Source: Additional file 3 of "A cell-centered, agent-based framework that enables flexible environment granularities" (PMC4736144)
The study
The authors build simulation software in which each agent stands for a cell (or another entity) on an irregular Delaunay/Voronoi grid, in two or three dimensions, and use it to mimic basic cell behaviours. The biological reference for their demonstrations is simple cysts grown in cell culture.

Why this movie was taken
It is the real culture shown beside the simulations, as an example of what the agents are meant to imitate. It is a single-panel, greyscale, transmitted-light time-lapse of alveolar-like cyst morphogenesis in Matrigel. No fluorescent marker, genotype or drug treatment is mentioned, and the paper does not name the cell type or species filmed. The clock at lower left appears to read hours:minutes:seconds, from 000:00:00 to about 137:39:09, that is roughly 30 min between images. No scale bar is visible and no scale is given.

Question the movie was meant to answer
How do the cells and multicellular structures in this culture behave over several days, individually and relative to one another?

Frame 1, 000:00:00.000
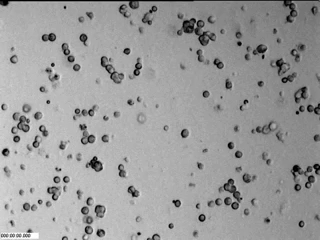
The culture is a dispersed population of cells, probably epithelial given the cysts they are meant to form, embedded in or resting on Matrigel, a basement-membrane gel rich in laminin and collagen IV. In other epithelia, integrins bind such a matrix and tell each cell which side is basal, cadherins join neighbours, and the apical surfaces turn inward around a lumen that fills as ions and water are pumped in. A cyst can start from one dividing cell or from cells that migrate together and aggregate; work on alveolar type II cells in Matrigel points to aggregation as a major route. Following the same cells for days should show how much motility, merging, division and death each contribute here.

At time zero the cells are mostly round and separate, with no obvious protrusions, as expected soon after dissociation and seeding, before they have engaged the matrix. Many already sit in pairs, short chains or lumpy clusters in which single cells can still be made out; these may be incompletely dissociated or have settled together. Some cells are sharp and others blurred, so they lie at different depths. The small dark fragments are probably dead cells or debris. No clear lumen is visible; the bright centres of single cells are more likely refraction by a rounded body.

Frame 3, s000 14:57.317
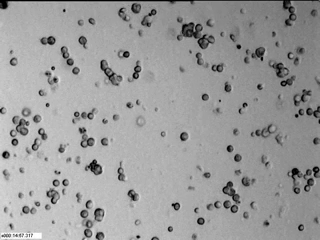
Over these first 15 minutes the cells have barely begun to act on the matrix: nearly all stay round, keep the same neighbours and put out no clear protrusions. Most of the field shifts together, which reflects movement of the gel or stage, not migration.

Against that shared shift, a few cells relocate on their own. One loose cell in the lower half travels about a cell diameter, a pale cell now lies beside a formerly solitary one in the upper half, and two clumps near the right side rearrange, one rounding up while the other loosens into separate cells. These changes are already present by about 12 minutes, together with the field shift, so I suspect passive settling or rolling in softly set gel. The remaining interval is under three minutes, too short to show whether the movement has slowed, and early active motility cannot be excluded. The loosening clump suggests that some starting contacts are weak, before firm cadherin adhesion. No division or lumen is visible, so these early groupings are not yet evidence of morphogenesis.

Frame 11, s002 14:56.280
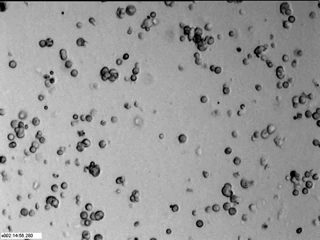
The cells have begun to act on one another: groups already in contact are compacting over these two hours, while most isolated cells stay round and in place. The clearest case is the chain in the upper left. It is still extended at about 30 minutes, has folded and shortened by one hour, and is a tight, rounded cluster by two. A pair nearby now shares one oval outline, several lumpy groups in the lower half and at the right have smoother borders, and the two large clumps near the top have drawn together.

Because most of the movement is among touching cells, active adhesion explains it better than passive settling. Probably cadherin contacts widen as cortical actomyosin pulls the group toward a sphere, as in other epithelial aggregates. A few cells show short tails or elongation, perhaps first traction on the matrix. Not every contact holds: the pale cell that had settled beside a dark one in the upper half moves clear of it between about 1.75 and 2.25 h, and some clumps loosen or reorganise as they join. I see no convincing division or lumen, so the growth of these groups so far comes from merging.

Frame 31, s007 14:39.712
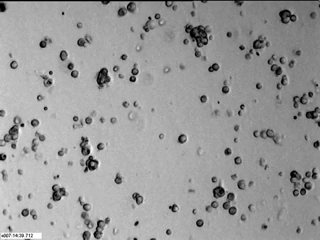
The aggregates have become motile and are now capturing neighbours, so assembly goes beyond tightening of existing contacts. In the lower left, a clump stretches toward two nearby single cells by about 4 hours. Both join it by 4 h 45 min, and the enlarged group then draws in. Just above, another small clump turns and shifts over several hours, nearly closing the gap to the cluster below it. The sprawling group near the top packs into a denser mass.

Many isolated cells stay round and almost stationary, so gel drift cannot explain these local encounters. Probably cells at clump edges pull on Matrigel or on neighbours, and cadherin contacts then hold what they reach. Chemical attraction or tension through the gel could also guide them, but neither is tested here. Contacts remain reversible: near the right side, a compact group opens into separate cells. Bright centres in a few rounded clumps could still be refraction, and I see no convincing lumen or division.

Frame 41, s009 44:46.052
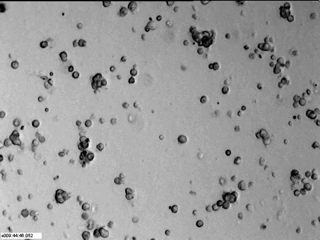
The culture has moved on from picking up single cells to joining whole aggregates, with multicellular groups moving as units. In the left half, the lower of two neighbouring clumps closes the remaining gap to the upper one and is in contact by about 9 hours, though each lobe stays distinct. In the lower right, a rounded clump moves more than a cell diameter into its neighbours and packs against them, while other cells line up behind it as a short chain. A four-cell row farther up folds into a compact group by about 8.5 hours.

Pairs also travel or swivel, yet many solitary cells have hardly moved, so contact may promote motility, perhaps by combining traction on the matrix with tension at cadherin junctions. Matrix-transmitted pulling remains possible. The bright centre of the lower left-side clump disappears as its cells rearrange, favouring refraction over a stable lumen. I see no clear division.

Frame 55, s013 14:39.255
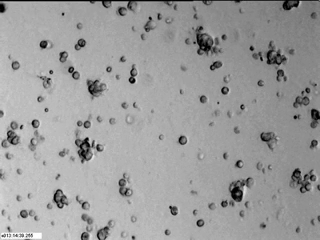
Aggregates are now merging and then remodelling as larger units, though not every connection survives. In the lower right, the clump pulls in the nearest cells of its chain and turns by about 11 hours. The chain breaks, leaving the rear cells behind, while the clump links to paler cells on its other side and tightens into a dense, smooth-edged body by 12 hours. The two groups in the upper right coalesce over the same period, and the two left-side lobes named earlier now form one mass. Near the bottom centre, two small groups join end to end, then fold together.

This join-then-round sequence fits expanding cadherin contacts and cortical contraction; the broken chain suggests that pulling can exceed the strength of a single junction. Compaction is not one-way: the top cluster loosens before rounding, while the upper-left one becomes more ragged, probably as edge cells pull outward. Most solitary cells stay put. The dense body's bright centre may be only refraction, and I see no clear division.

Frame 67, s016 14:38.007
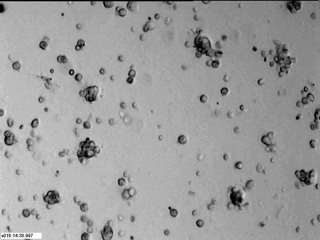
The aggregates are still recruiting neighbours, but they are also exchanging positions internally and reopening, so they behave more like fluid cell groups than fixed cysts. The merged left-side mass contacts a single cell on its flank by about 13 h 45 min and draws it against its edge over the next hour, then tightens into a rounded cluster. The lower-left clump changes from elongated to nearly round by about 14 h 45 min, and the loose cells near the right edge pack together by about 15 hours. The ragged upper-left cluster smooths again, so its outward pulling was temporary.

Cadherin adhesion and cortical tension probably drive this rounding, while edge-cell traction opposes it. The upper-right aggregate spreads into a looser, grape-like group as it meets the pair below, and the dense lower-right body becomes lobed. That body's lost bright centre again favours refraction over a lumen. Many solitary cells remain nearly stationary; I see no clear division.

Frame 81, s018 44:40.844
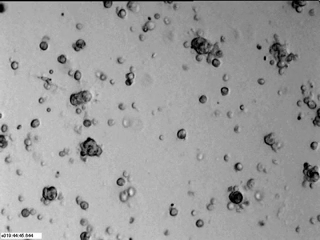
The aggregates are moving as cohesive bodies while some tighten enough to hide their separate cells. The upper-left cluster pushes a lobe down toward a solitary cell by 17.5 to 18 h, then swings and lengthens into a two-lobed oval by about 19 h 45 min, shifting sideways. The solitary cell leaves its rounder neighbour and advances to just below the cluster. Its approach without visible contact suggests tension through the Matrigel, though its own migration or chemical attraction would also fit.

The lower-right body, lobed at the start, becomes a dense, smooth sphere by about 18 h and stays that way, consistent with strengthened junctions and cortical contraction. The lower-left and merged left-side masses also show fewer distinct lobes. Two clumps travel outward: one leaves the field at the bottom and another reaches the left edge, so those losses are migration, not death. Many single cells barely move, and I see no clear lumen or division.

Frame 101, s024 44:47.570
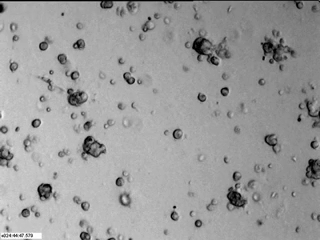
Different aggregates are now going opposite ways: some form continuous, smooth surfaces while others come apart. The merged left-side mass gains a sharp, continuous outline around a paler interior within about two hours and keeps it, while still pushing a blunt lobe out on one side; the lower-left clump follows by about 22 h. Probably its outer cells are sealing their contacts into an epithelial-like rim. The pale middle lasts longer than earlier bright centres, so an early lumen is possible, but cells or refraction there could look the same. Near the right edge, loose cells merge into one curved-edged body by about 23 h.

By contrast, the lower-right sphere pushes out a lobe between about 22 and 23 h and becomes a lobed oval, so its compaction was reversible; a single cell nearby then advances about one diameter toward it by 24 h. The upper-left cluster pushes a small rounded body out of its flank by about 24 h, and the cells below it touch it briefly near 20.5 h but are not retained. The top cluster's dense part rounds up and pulls apart from its looser flank, and the upper-right group splits into two lobes, suggesting that contraction within a lobe can outcompete weak junctions between lobes. I see no clear division.

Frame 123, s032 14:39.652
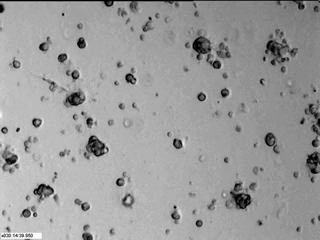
The aggregates are still turning over their architecture, and the smooth rims of the last interval mostly prove temporary. The merged left-side mass keeps its pale interior until about 26.5 h, then separate lobes bulge through it by 27.5 to 28.5 h. I would therefore withdraw the possible early lumen there. The lower-left clump also notches and opens into an irregular, lobed group by about 29 h, probably as cells rearrange faster than their junctions mature. The top cluster goes the other way: its dense part becomes a smooth sphere, leaving its flank cells outside.

The clearest active migration so far is by a rounded cell or small group near the centre, long stationary. It extends a slender process about two-thirds of its own diameter long from about 27.25 h, travels nearly one diameter along that side by 29.75 h, and has drawn the process in by 30 h. Crawling by protrusion and traction on the matrix fits this better than drift, because a small neighbour beside it moves much less.

The upper-left cluster takes back the small body on its flank by about 26.5 h and stays compact. A thin, straight strand runs from it to outlying material, perhaps Matrigel under tension or a cell process. The lower-right body gains the single cell that was approaching it by about 28 h, stretches, then re-rounds by 30 h. I see no clear division.

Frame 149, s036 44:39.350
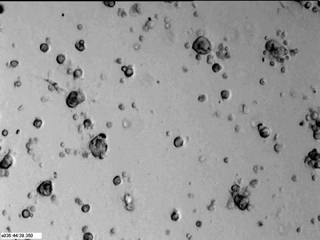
The aggregates are still remodelling, and two now seem to act as coordinated units rather than loose collections. The merged left-side mass elongates, then turns as a body after about 32.5 h: its dark cap and its opposite small lobe both swing the same way round. By 36.75 h the cap still protrudes, but the body has become a paler, more even oval. Traction by outer cells on the Matrigel, transmitted through junctions, probably turns it, though internal rearrangement could mimic part of this. The lower-left clump pulls its lobes in by about 32.5 h and stays compact, so its earlier opening was reversed.

The upper-left cluster instead resolves into a dense lobe and a paler one, while its strand persists without visibly drawing the outlying cells closer, weakening the idea of pulling at a distance. The lower-right body loosens again, and an oval near the right reopens into two unequal lobes, more likely rearrangement than division. The top sphere holds its smooth boundary. The paler interiors do not establish a lumen.

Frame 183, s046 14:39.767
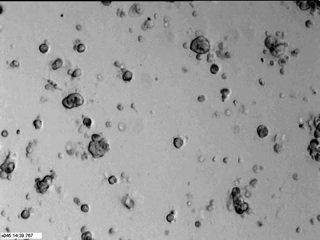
Stable and unstable aggregates are separating more clearly. The upper-left cluster draws its dense and paler lobes under one smooth outline by about 39.5 h and keeps this peanut-shaped form. The top sphere also retains its rim, so both have probably built stronger junctions and basal matrix contacts. In the upper right, the loose, grape-like group sorts into two rounded bodies pressed together by about 43 h, so even a loose group can consolidate. None of the paler interiors proves a lumen.

The merged left-side mass does not continue its turn: after about 41 h its cap moves back the other way, to the top. Its surface becomes bumpy over the same hours, with small beads along one flank by 45 h. These could be loosening cells, blebs or dying cells being extruded. The lower-left clump opens and extends toward small neighbours by about 42.5 h, while the lower-right body stretches into a lobed column, suggesting that traction exceeds rounding tension.

The two-lobed oval near the right rearranges into a dumbbell by about 38.5 h, then becomes one sphere by 40.5 h and stays so, which supports rearrangement over division. The left-edge clump lengthens a tapered extension, probably pulling on Matrigel, and another aggregate enters at the upper-right corner. I see no clear division.

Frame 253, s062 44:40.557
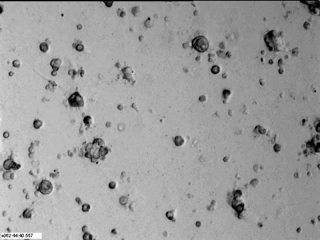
Smooth aggregates still do not amount to a settled endpoint: some reach a spherical form while others lose it. The lower-left clump resolves its lobes into a sphere by about 54 h, leaving small cells or fragments outside, and keeps it with a ring-like inner contour. The upper-left peanut rounds up by 51 h, so its two lobes do fuse, but between about 58.5 and 62.5 h it loses its pale rim, shrinks slightly and turns angular. That could be strong contraction, uneven pulling on the gel or declining health. The inner contours here and in the top sphere could be an early cell layer around a lumen, but stacked cells would look similar.

The merged left-side mass absorbs its cap by 48 h, then bulges progressively into a rosette of separate lobes, probably because junctions between lobes weaken. The right-hand sphere, stable until about 54 h, breaks into a small irregular group with scattered pieces by 60 h; a sphere above the field's centre roughens by 51 h. Cell death or dispersal could explain both. I see no clear division.

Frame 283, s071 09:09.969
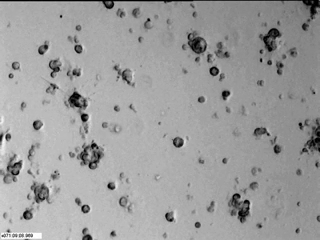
Loosening now outpaces rounding: even a well-sealed aggregate loses its form. The lower-left clump is a smooth, pale-centred sphere at about 64 h. Pale material appears beside it by 64.5 to 65 h, its outline has broken into lobes by 66 h, and it stays ragged to 71 h. Loss within about two hours suggests rupture of a tensioned rim, perhaps a collapsed early cyst, but junction failure in a solid aggregate would look similar. Fine particles also thicken across the medium, peaking near 66 h around a one-hour break in the recording and clearing by about 71 h, so a change in the medium could have contributed.

The merged left-side rosette grows rougher and breaks into smaller peripheral lobes around a bright centre, which could be a gap between cells as easily as a lumen. The upper-left cluster lengthens and frays, with fine processes or matrix strands around it, so simple contraction no longer explains its angular shape. The lower-right column opens into separate lobes by about 70 h. Cell traction, blebbing or death could all contribute.

The top sphere largely keeps its rim but has a small rounded body on its flank by 71 h, either recruited or extruded. Many solitary cells stay put, so the breakup is confined to aggregates. I see no clear division.

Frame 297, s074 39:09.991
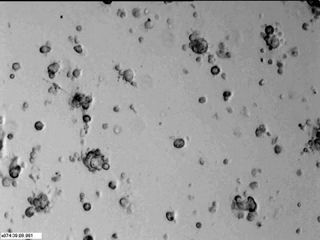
Loosening has not ended active assembly: ragged aggregates still travel and turn, and smaller groups round up again. The merged left-side rosette shifts away from its old position while one rounded lobe passes from its lower edge to its outer flank and the dark top lobe moves the opposite way, both in the same rotational sense. The body is therefore probably turning, by coordinated traction through surviving junctions, although the lobe could also crawl around the rim. The sense is counterclockwise, opposite to the turn at 32 to 37 h, so the mass holds no fixed handedness. Its paler core now has a ring-like contour, but that is not proof of a lumen.

The lower-left clump, still lobed, moves down to touch its round neighbour by about 74.5 h, which argues against death as the whole explanation for its breakup. The upper-right group resolves into a dark sphere and a paler one, and the left-edge clump compacts. By contrast, the lower-right body spreads wider and the upper-left cluster's darkest part frays as a rounded lobe swings around its side. The near-central sphere becomes oval, but I see no clear division.

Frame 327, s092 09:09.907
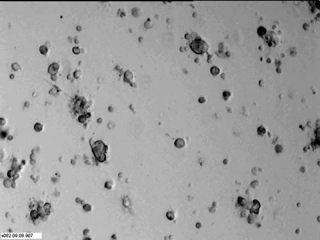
Aggregates can still recover cohesion after fraying, and one now does so while moving. By about 78 h the merged left-side rosette has lost its beaded fringe and sealed into a pale oval with one continuous dark rim. Little material is left at its outer flank, so most lobes were probably reabsorbed rather than shed. It then moves away from the small cells beside it, swings upright and narrows into a wedge. From about 80 h a thin, curved process stands out from one flank, pointing toward the upper-left cluster, and persists to 82 h. Adhesion and cortical tension probably rebuilt the rim, and traction on Matrigel, perhaps through this process, then stretched it; the pale interior is still not proof of a lumen.

The upper-left cluster dissolves into a granular halo, yet contacts the round body below it by about 78 h. The left-edge clump opens into separate cells. In the upper right, the pale sphere loses its outline while its dark partner becomes denser, so the two fare differently despite touching; death could explain either. Several smaller groups round up. I see no clear division.

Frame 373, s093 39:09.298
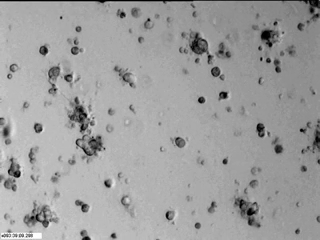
The merged left-side mass has become polarised: one side keeps a smooth rim while the other frays. It draws in its thin process by about 84 h, so that extension was reversible. By 86 h a pale, sharply outlined lobe faces away from a darker, granular flank. The pale side then pushes out broad lobes, fastest around 90 to 92 h, as the mass drifts toward the upper-left cluster, whose small lower cells nearly bridge the gap by 93.6 h. Probably cortical tension relaxes locally while cells on that side crawl or bulge outward; fluid pressure is possible, but the pale lobe does not prove a lumen. The dark flank may hold loosening or dying cells.

The lower-left clump, now joined with its round neighbour, loosens into a broad rosette of rounded lobes by about 91 h. In the upper right, the dark sphere loses its edge from about 86 h and blends into its ragged partner, so it was not spared after all. The lower-right pieces draw together, and the left-edge clump compacts by about 90 h. A small sphere farther right becomes two-lobed by about 88 h: division is possible, but rearrangement fits equally well.

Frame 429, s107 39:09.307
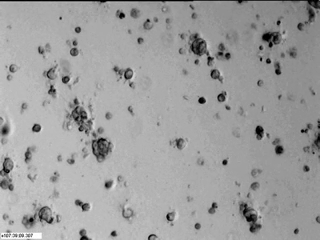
The balance swings back toward cohesion, with several frayed aggregates resealing while at least one small sphere breaks up. The merged left-side mass loses its polarity: its broad pale lobes draw in mostly between about 96 and 98.5 h, and by 103 h the granular flank has become part of a rounded, scalloped body. So that flank was mostly loosened, living cells rather than a dying side. The mass also shifts away from its old position, leaving small pale cells behind and not fusing with the upper-left cluster. Cortical tension and renewed cadherin contacts probably pulled the lobes in.

The lower-left clump similarly turns from a rosette into a smooth oval by 107.6 h, leaving a granular remnant beside it. The left-edge clump smooths too, and the ragged partner in the upper right regains a round rim. These inner contours still cannot distinguish a lumen from stacked cells. By contrast, a dark sphere near the upper left is intact at about 101.6 h and reduced to pale pieces 15 minutes later. So abrupt a loss suits rupture, probably by death, better than gradual dispersal. The near-central sphere roughens more slowly, from about 99 h. I see no clear division.

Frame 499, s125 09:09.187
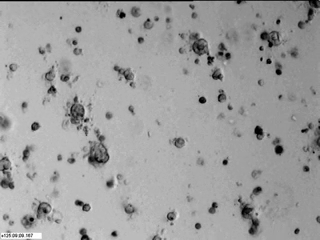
The larger aggregates keep cycling between opening and resealing, and several now restore a rounded form. The merged left-side mass elongates by about 113 h, with a smooth pale dome above a dark lobed end. By 116.5 h the dark end has swung to the lower left and the mass has moved away from the upper-left cluster, so it is probably turning by coordinated traction on the Matrigel. It re-rounds, opens at the top around 122 h and reseals by 125 h, so its rim remains unstable.

The upper-left cluster, granular for days, draws its lobes into a compact oval, leaving a halo of small cells or fragments. Both upper-right bodies also regain clearer round edges.

Beside the lower-left clump, a small pale body swells after about 116 h into a thin-walled ring: a swelling, dying cell is more likely than a fluid-filled cyst. Smaller spheres fare worse; two in the upper half roughen into lobes, probably through junction loss or death. I see no clear division or proven lumen.

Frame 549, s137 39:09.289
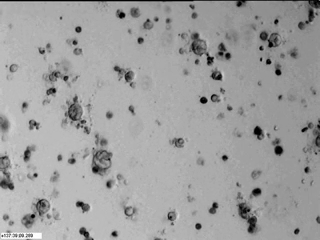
The culture ends with its largest aggregates cohesive but still remodelling, while several small spheres come apart. The merged left-side mass tightens into a rounder body by about 129 h and holds it to about 132.5 h, then broadens as pale lobes unfold along one side, leaving curved inner contours and a notched edge. These are probably cells or epithelial-like folds sliding over one another; a folded lumen is possible but unproven. A compact dark body stays on its lower flank, perhaps a dying cell held at the edge. The upper-left cluster smooths further, and the lower-left clump becomes rounder with a ring-like interior, probably through renewed junctional tension.

The thin-walled ring beside that clump persists to about 135.4 h and is gone 15 minutes later, with only small bodies left there. Such a sudden collapse supports a swollen dying cell that ruptured. A small sphere at the left splits into lobes from 131 h, and the near-central sphere roughens further; death or junction loss fits better than division. Right of centre, a sphere moves toward a stationary dark cell, leaving fragments behind. Over these days, motility, merging and reversible adhesion dominate, with no clear division.

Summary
Separate, probably epithelial cells build multicellular bodies in Matrigel mainly by moving, sticking and merging. Known epithelial mechanisms suggest a balance: cadherin adhesion and actomyosin tension round a group, while traction on the matrix stretches or opens it. At 0 h most cells are single or in small groups. By 2 h touching cells compact, by about 5 h clumps capture neighbours, and by 9 to 13 h whole aggregates join. Separate bodies in view fall from about 105 to about 80 by 45 h and then change little, so most net merging is over by then. From about 20 h some aggregates form smooth rims around paler interiors, but many soon become lobed again. The top aggregate largely keeps its rim from about 30 h. The merged left-side mass turns at about 32 to 37 h, frays by 71 h, reseals by 78 h, opens again near 92 h and regains cohesion by 103 h. At 137 h several large aggregates have rounded rims and inner contours, while some small spheres have broken up. I saw no clear division, and no lumen is proven.

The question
The movie answers this partly. Individually, some cells join neighbours and others stay put, and movement fades: about a third of single-cell-sized bodies keep their place to within half a cell diameter from 2 to 25 h, against more than four-fifths from 108 to 138 h. Near the centre, one small body migrates behind a visible process at 27 to 30 h. Collectively, aggregates compact, travel, fuse, turn, fray and reseal, so growth comes largely from merging. This matches primary human alveolar type II cells in Matrigel, where clusters grew by aggregation only, moved as units and rearranged internally, without detectable proliferation [PMC2653231]. The 36 h frame shows smooth-rimmed bodies, 74 h the left-side rosette and frayed neighbours, and 137 h renewed rounding beside broken small bodies. Whether these become true cysts is unresolved: transmitted light cannot separate a lumen from stacked cells. Images 15 minutes apart should catch many divisions, but not those hidden by depth or inside aggregates. Cell identity and polarity are also unknown.

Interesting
First, the left-side mass appears to turn repeatedly: clockwise near 32 to 37 h, counterclockwise near 71 to 74 h and clockwise near 113 to 116 h. These are partial turns that reverse, not steady rotation. Collective migration against the matrix could cause them, and I am moderately confident; internal rearrangement could mimic them. Three-dimensional nuclear tracking, with integrin or myosin inhibition, would test it. In type II cells an integrin-blocking antibody limited cluster growth without stopping migration [PMC2653231], so turning and merging should be scored separately.

Second, aggregates fray and reseal over hours to days, so loosening need not mean death. Junction strength may fluctuate, or a fluid-filled rim may rupture and heal. Much fraying near 64 to 71 h coincides with fine particles in the medium, so culture conditions may contribute. I am confident of the cycling but not its cause. Live E-cadherin and actin reporters, plus a lumen dye and apical markers, would separate these.

Third, some losses are abrupt: a dark sphere breaks up within 15 minutes near 101.75 h, and a swollen ring vanishes as quickly near 135.5 h. Large aggregates instead come apart and recover. Group contact may protect survival, as in other epithelia, but I am only weakly confident. Most small bodies that stay put are only slightly darker at 137 h than at 74 h, and many cells were as dark at 0 h, so darkness alone does not report death. Caspase and membrane-integrity dyes, compared across aggregate sizes and with cadherin blocked, would test it.

